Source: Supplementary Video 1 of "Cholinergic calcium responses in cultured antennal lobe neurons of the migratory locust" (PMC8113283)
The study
The authors dissociate antennal lobes (the primary olfactory centre) of fifth-instar Locusta migratoria, keep the neurons in culture for at least seven days, and use calcium imaging to test drugs acting on acetylcholine receptors. Neurons with somata under about 20 µm are classed as projection neurons, larger ones as local interneurons.

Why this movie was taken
It accompanies the agonist experiments. Cells are loaded with the calcium dye Cal-520 AM (brighter when cytosolic calcium rises), shown in false colour from dark blue (0) to white (255). Four panels (a-d) show different fields, each with one circled cell; the type of each circled cell is not stated. Under continuous perfusion, 1 min pulses of nicotine (1 µM, nicotinic agonist) and pilocarpine (10 µM, muscarinic agonist) alternate, with 9 min washouts; calcimycin (5 µM, calcium ionophore) serves as reference. Drug names are printed at the top. Widefield images were acquired every 2 s; the clock, apparently h:min:s, runs from 00:00:02 to 01:09:54. Scale bar 50 µm.

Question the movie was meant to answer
Does calcium in individual neurons change with each drug, and do cells differ from one another?

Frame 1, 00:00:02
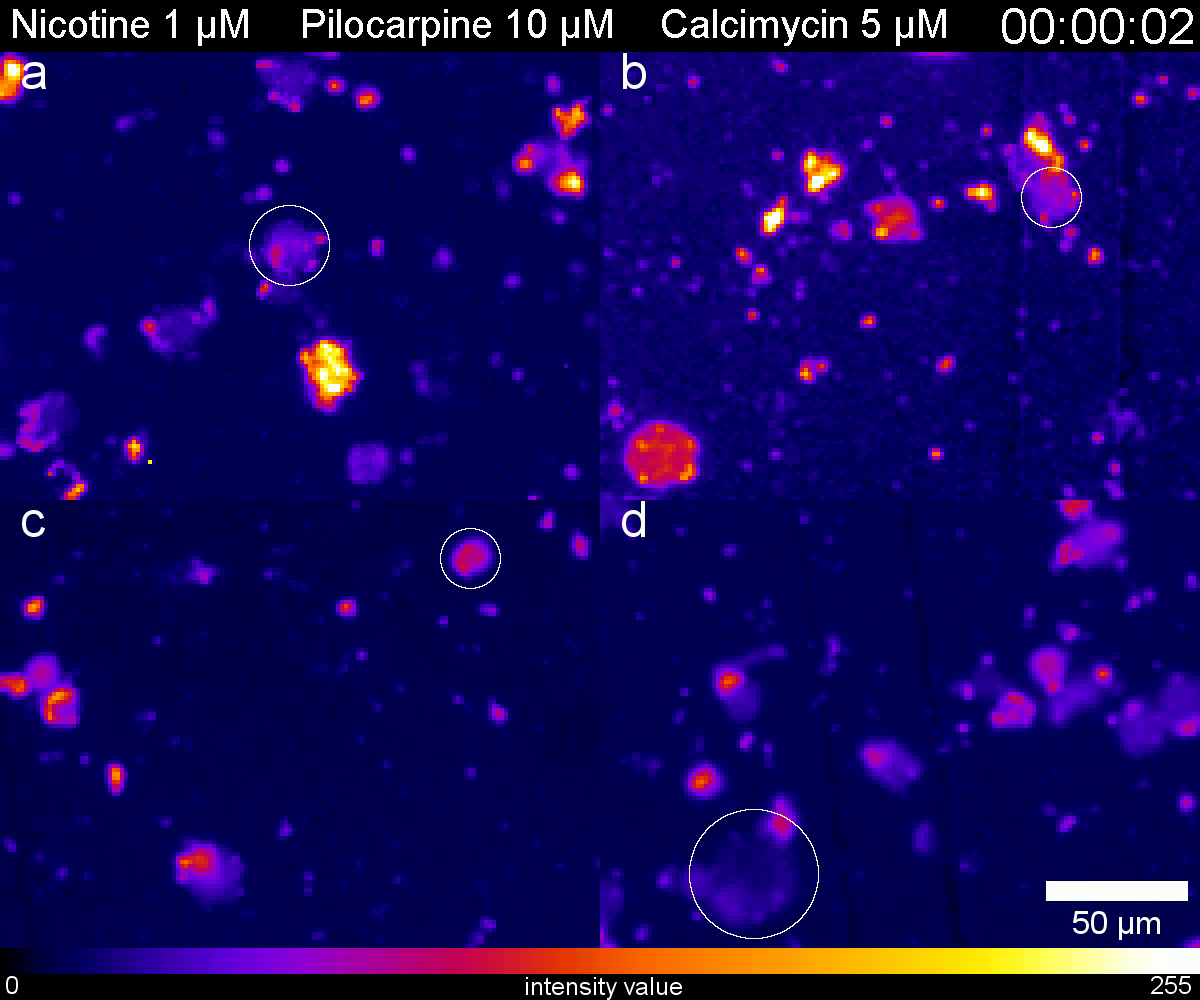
These are antennal lobe neurons from the locust, removed from their circuit and kept as scattered somata, so each cell's own receptors can be tested largely without its normal synaptic input. In the intact lobe, olfactory receptor neurons release acetylcholine onto projection neurons and local interneurons. From other insect work, nicotinic receptors are cation channels that depolarize the cell, so calcium can enter through voltage-gated channels and perhaps partly through the receptors themselves. Muscarinic receptors act more slowly through G proteins; the fly A-type couples to Gq in expression systems and can release stored calcium (PMC6641838). Nicotine and pilocarpine will probe these two routes separately, while calcimycin carries calcium across membranes without any receptor, testing whether dye and cell can still report a rise.

Two seconds in, the circled neurons are presumably at rest, low on the intensity scale: dim in a and b, moderately brighter in c, barely above background in d. These differences cannot be read as calcium levels, because dye loading, cell thickness and focus also set the brightness of a single-wavelength dye. The very bright, compact bodies may be damaged cells or fragments holding concentrated dye, though brightness alone cannot show that. By the scale bar, the soma in d is about 30 µm across, fitting a local interneuron. The one in c, about 12 µm, and those in a and b, about 15 µm, fall below the 20 µm cutoff and fit projection neurons.

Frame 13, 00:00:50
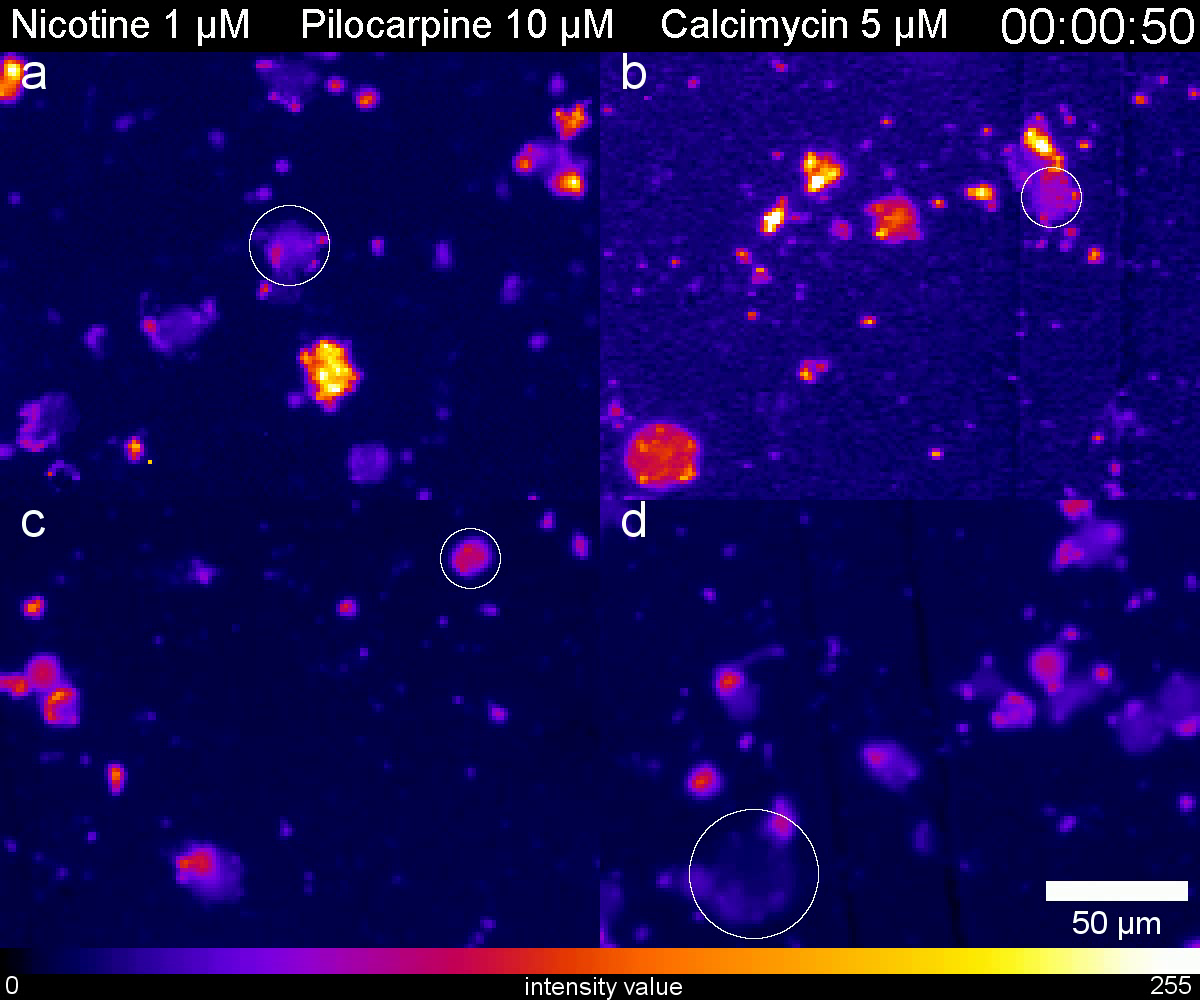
The circled neurons hold a steady resting calcium level over these 48 seconds: all four somata keep nearly the brightness they started with, and none shows a transient that stands out from the flicker. Calcium entry and leak are probably balanced by pumps and exchangers that expel calcium or return it to stores. Not every cell is silent. The soma at the top edge of a brightens by about a third and fades again within some 30 seconds, and a clustered neuron in c gains slowly. Some cells may therefore be spontaneously active even without olfactory receptor neuron input, and single spikes elsewhere could raise somatic calcium too little or too briefly to be seen.

This gives each circled cell its own baseline, against which a later drug response can be judged despite unequal dye loading. In b the cell-free background is slightly brighter at 00:50, so a small rise there should not be read as calcium. The somata stay attached while loose fragments in a and b shift or vanish, probably carried by the perfusion, so those changes are not cell responses.

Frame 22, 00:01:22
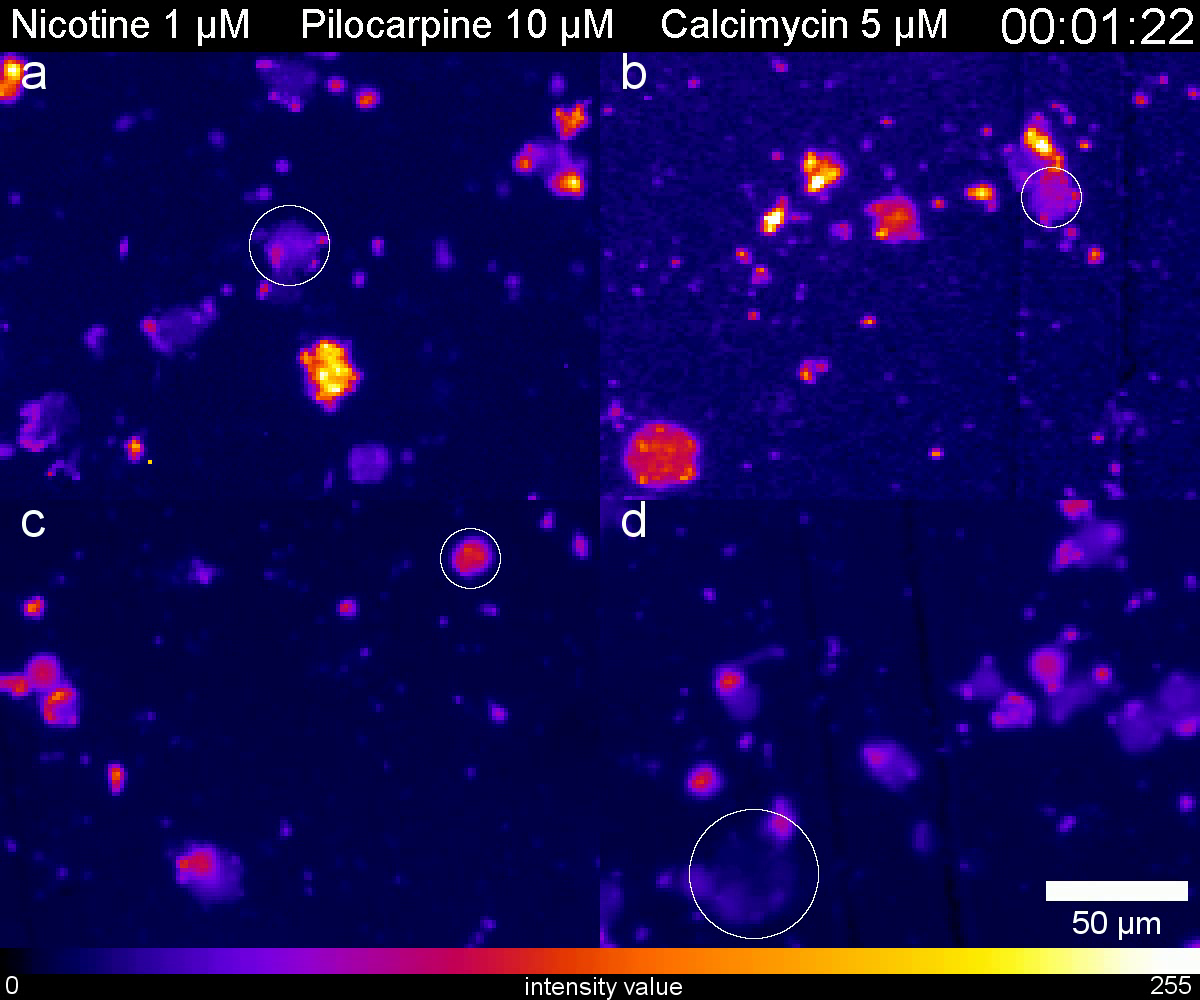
The small neuron circled in c is starting to raise its cytosolic calcium, while the other three circled cells stay at rest. Its Cal-520 signal holds steady until about 01:06, then climbs modestly through 01:14 and 01:22. The other cells in c do not brighten with it, so a change in illumination or focus across the whole field is unlikely.

No drug name is highlighted in the header, so this is most likely spontaneous activity during the baseline: a burst of firing that admits calcium through voltage-gated channels, or a small release from stores. A drug response would be expected to involve more cells at once. If this neuron is active by itself, its later drug responses will have to be judged against that activity.

In b, the cell-free background darkens again while the circled soma barely changes, supporting the earlier reading that its drift is not cellular calcium.

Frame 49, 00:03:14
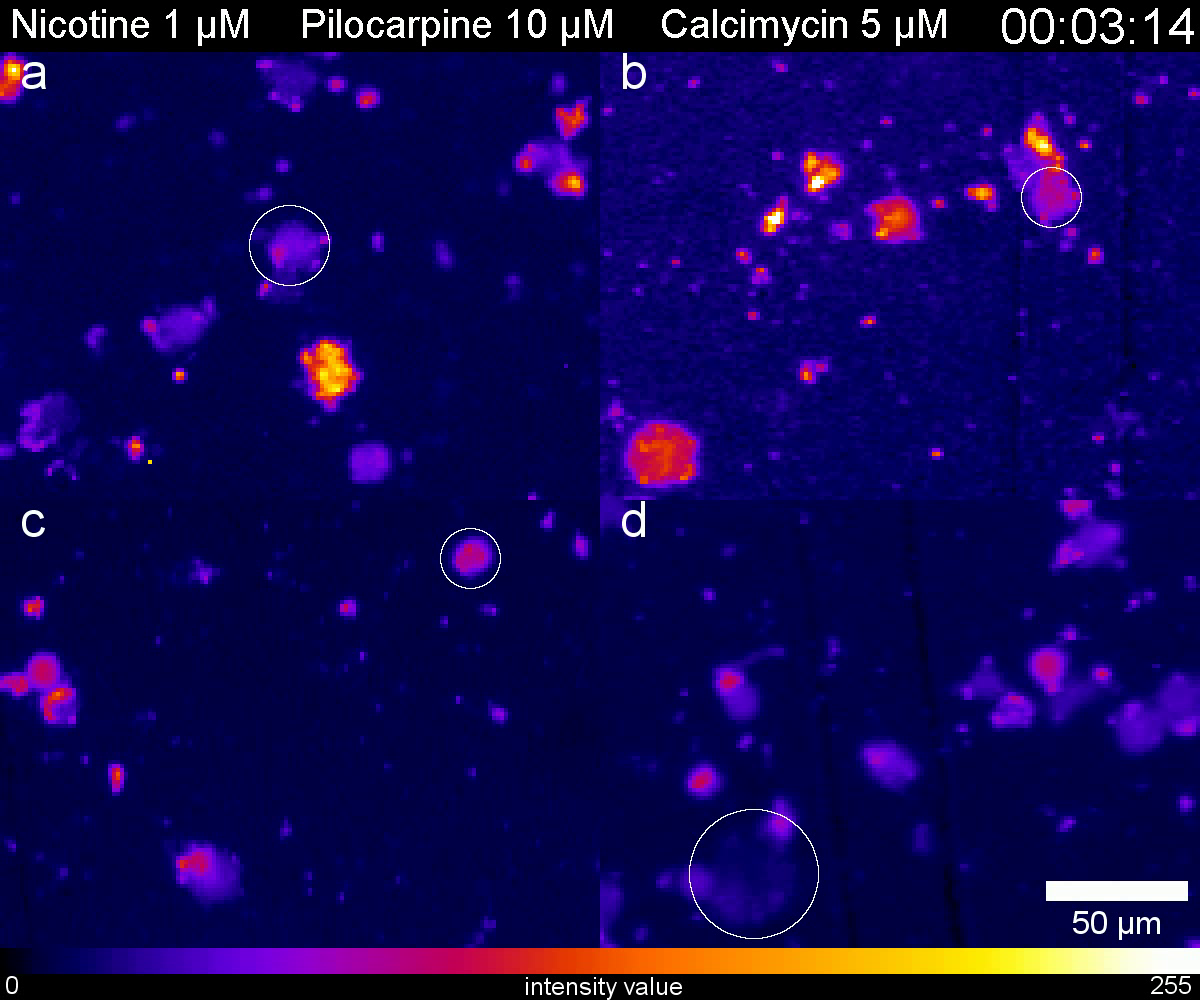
The small neuron in c brings its calcium back down instead of building a sustained response. Its Cal-520 signal peaks near 01:30, about a quarter above its earlier level, is falling by 01:46, is close to baseline by 02:02, and then only wavers. The rise is well above the flicker, so it was probably a brief spontaneous calcium event, cleared by pumps, exchangers or uptake into stores within about half a minute. No drug name is highlighted, so nicotine need not be invoked.

The circled neurons in a and d stay at rest, but a small neuron in d's right-hand cluster roughly doubles its signal by about 02:10 and fades again by 03:14, a second spontaneous event in an uncircled cell. The circled soma in b looks slightly brighter by 03:14, but two larger bodies in its field brighten too, so a shared optical drift could explain it. Several uncircled somata also brighten faintly and slowly, including the elongated cell beside the circled one in a; these changes are too small and gradual to call responses.

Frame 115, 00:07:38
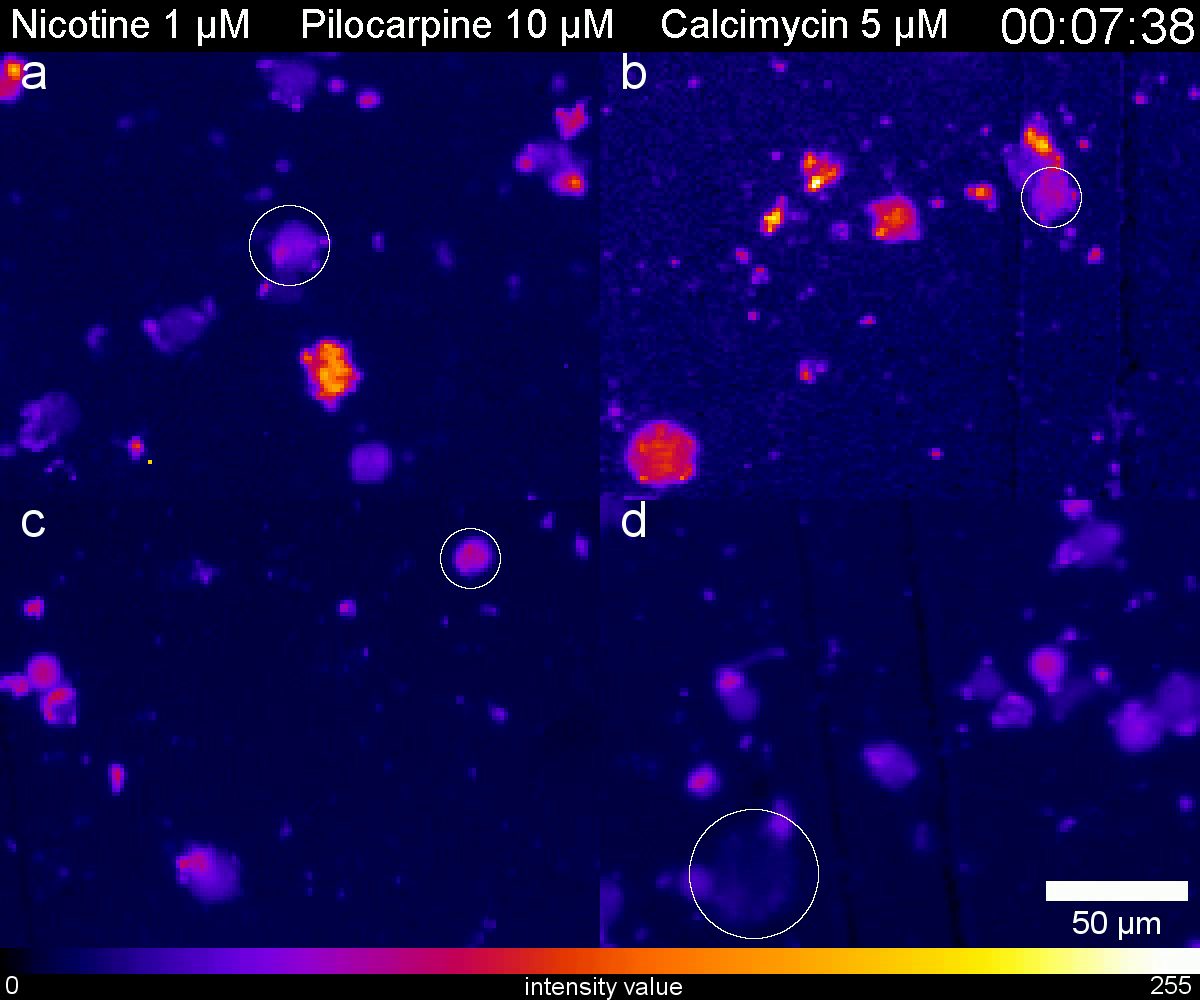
The circled neurons stay near rest for these four and a half minutes, with no clear calcium transient in any of them. The somata in a and d barely change; b's swells slightly until about 05:00 and then fades, and c's drifts down unevenly. In b and a, bright compact bodies fade as well. A gradual loss of dye signal, by bleaching or leakage, therefore explains the decline better than active calcium removal, although a small contribution from pumping cannot be excluded.

The fading also argues against the faint brightening at 03:14 being an early agonist response: the circled soma in b loses its slight gain, and the elongated cell in a dims again. One soma in the cluster in d ends slightly brighter, too gradually to call a response.

No drug name is highlighted, so this is still baseline, and it is not silent. The small pair in d's right-hand cluster shows separate rises: the right-hand cell peaks sharply near 04:50, while the left-hand one rises around 06:00 and again after 07:00. These neurons therefore raise calcium without any agonist, which intrinsic firing or store release could explain.

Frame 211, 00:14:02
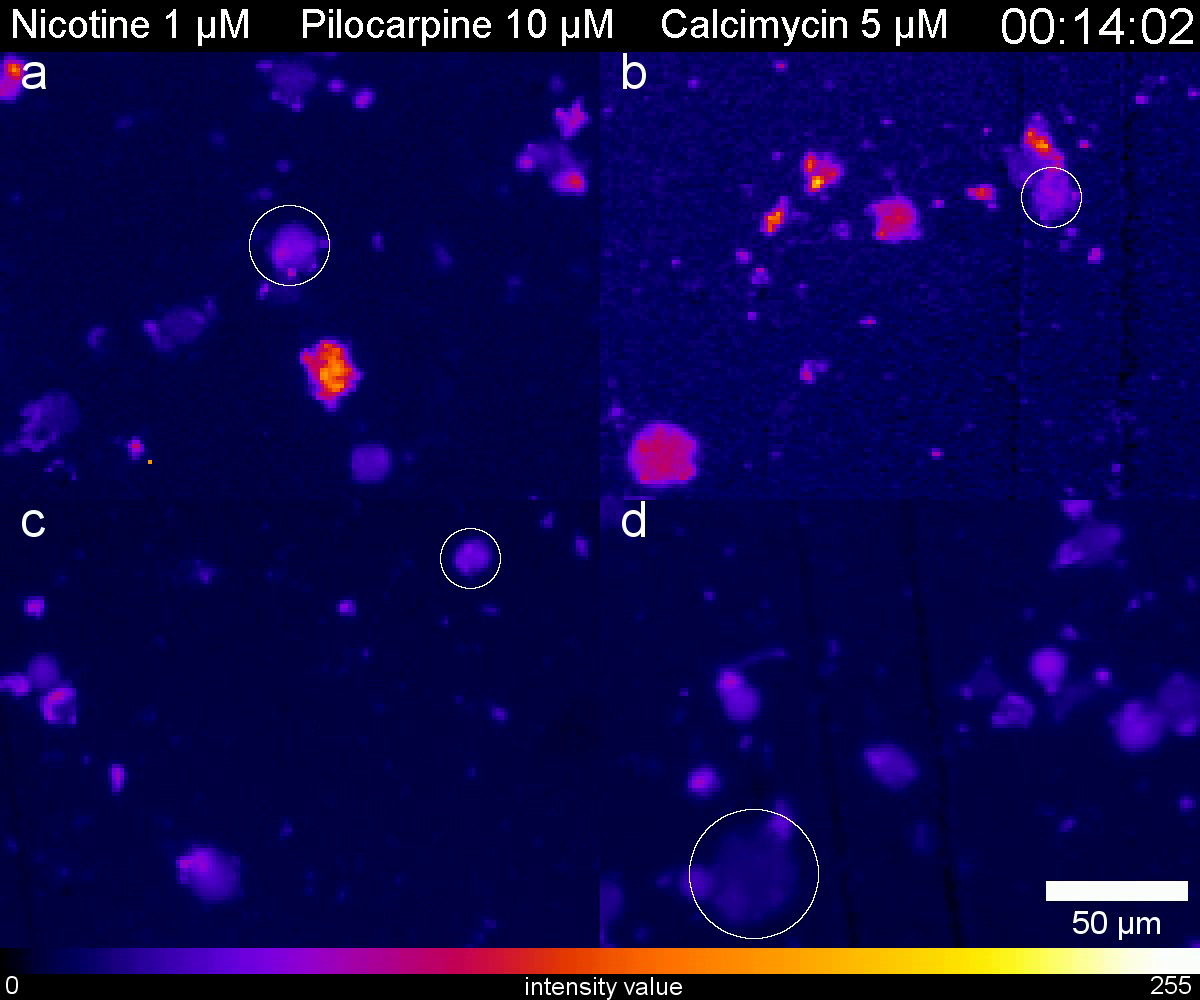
The neurons answer nicotine with a clear calcium rise that largely reverses within two minutes. The header marks nicotine from about 11:06, and the responses are staggered. c's circled soma jumps within about ten seconds and peaks near 11:20; d's large soma nearly triples its dim signal by 11:38. b's rises only modestly, and a's starts about 40 seconds after the cue, more than doubling by 12:10. Most cells in a rise late together, so slower drug delivery to that field is likelier than slower receptors. Nicotinic channels probably depolarize these cells and admit calcium, partly through voltage-gated channels.

Small debris does not join in, which argues against an optical artefact. The bright irregular body in a does brighten, by nearly a fifth, so it is probably a living cell heavily loaded with dye.

Recovery differs too: at 12:58 a's circled soma is still raised and falls only by 14:02, while d's large soma stays slightly brighter. Larger loads or slower extrusion could explain this. c's circled neuron and its clustered neighbour end below their pre-drug level, perhaps from reduced calcium entry or boosted extrusion, though dye loss contributes. That neighbour had already flared near 08:15 and was high again when the cue came on, so its rise is only partly nicotine's. b's weak response could reflect few receptors or poor health.

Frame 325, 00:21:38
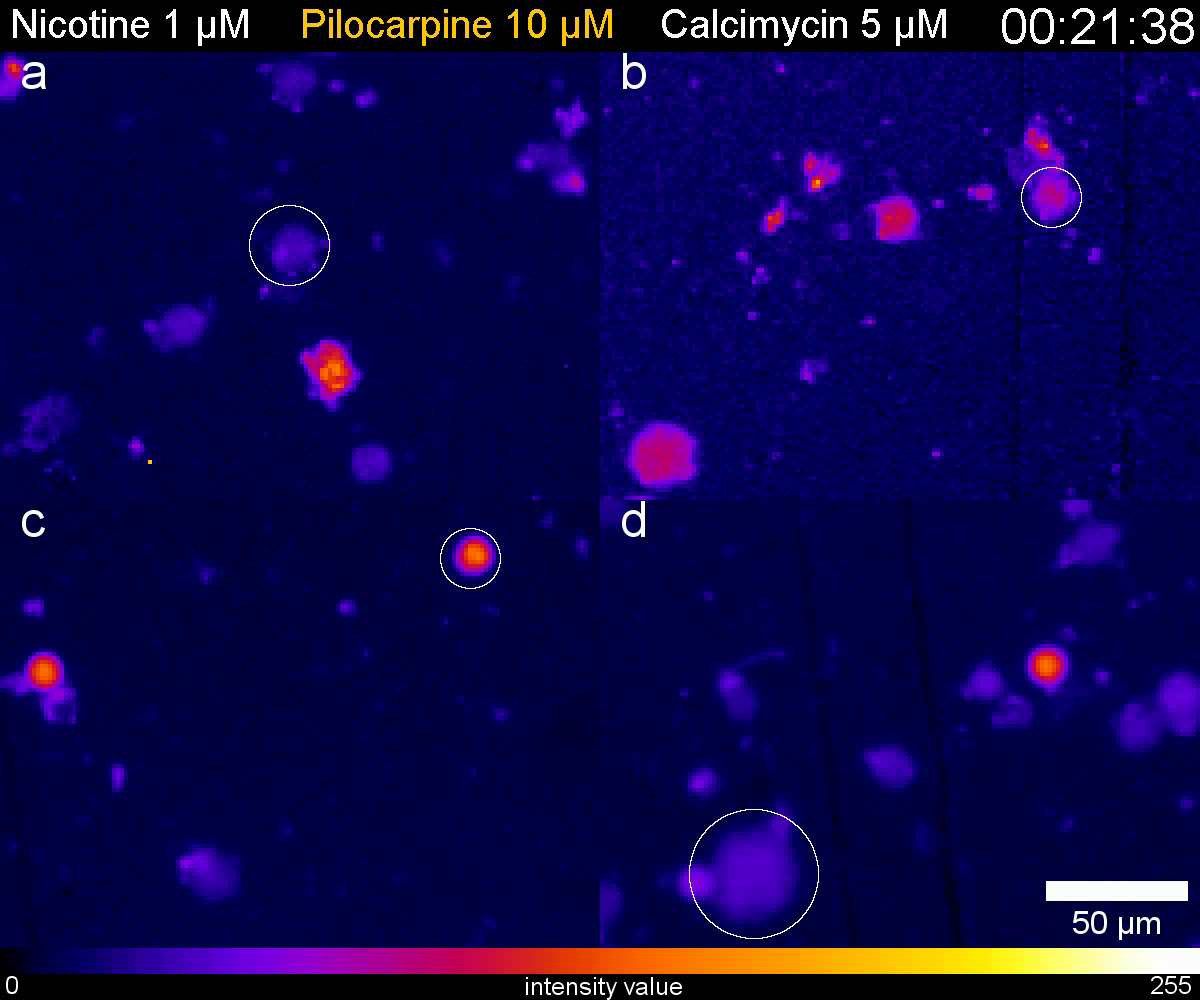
The neurons now answer pilocarpine, and their pattern differs from the nicotine response. With pilocarpine marked from about 21:06, Cal-520 rises within seconds in c's circled soma, climbs more gradually in b's, and jumps across d's large soma only near 21:34, while a's circled cell, the strongest nicotine responder, stays at rest. The elongated cell beside it does brighten, so the drug probably reached that field. Individual neurons therefore seem to differ in their balance of nicotinic and muscarinic signalling. Muscarinic receptors probably act through Gq and IP3 to release stored calcium, or raise excitability and so calcium entry; the calcium signal alone cannot separate these.

Some cells were active before the drug. A clustered neuron in c is raised at 15:14 and 16:34, but it had been quiet since at least 20:00 and switches on within about ten seconds of the cue, so this rise is probably driven by pilocarpine. A small round one in d fluctuates repeatedly, and its high signal now may be partly spontaneous. Lingering nicotine effects are possible too.

b's response makes poor health an unlikely explanation for its weak nicotine answer.

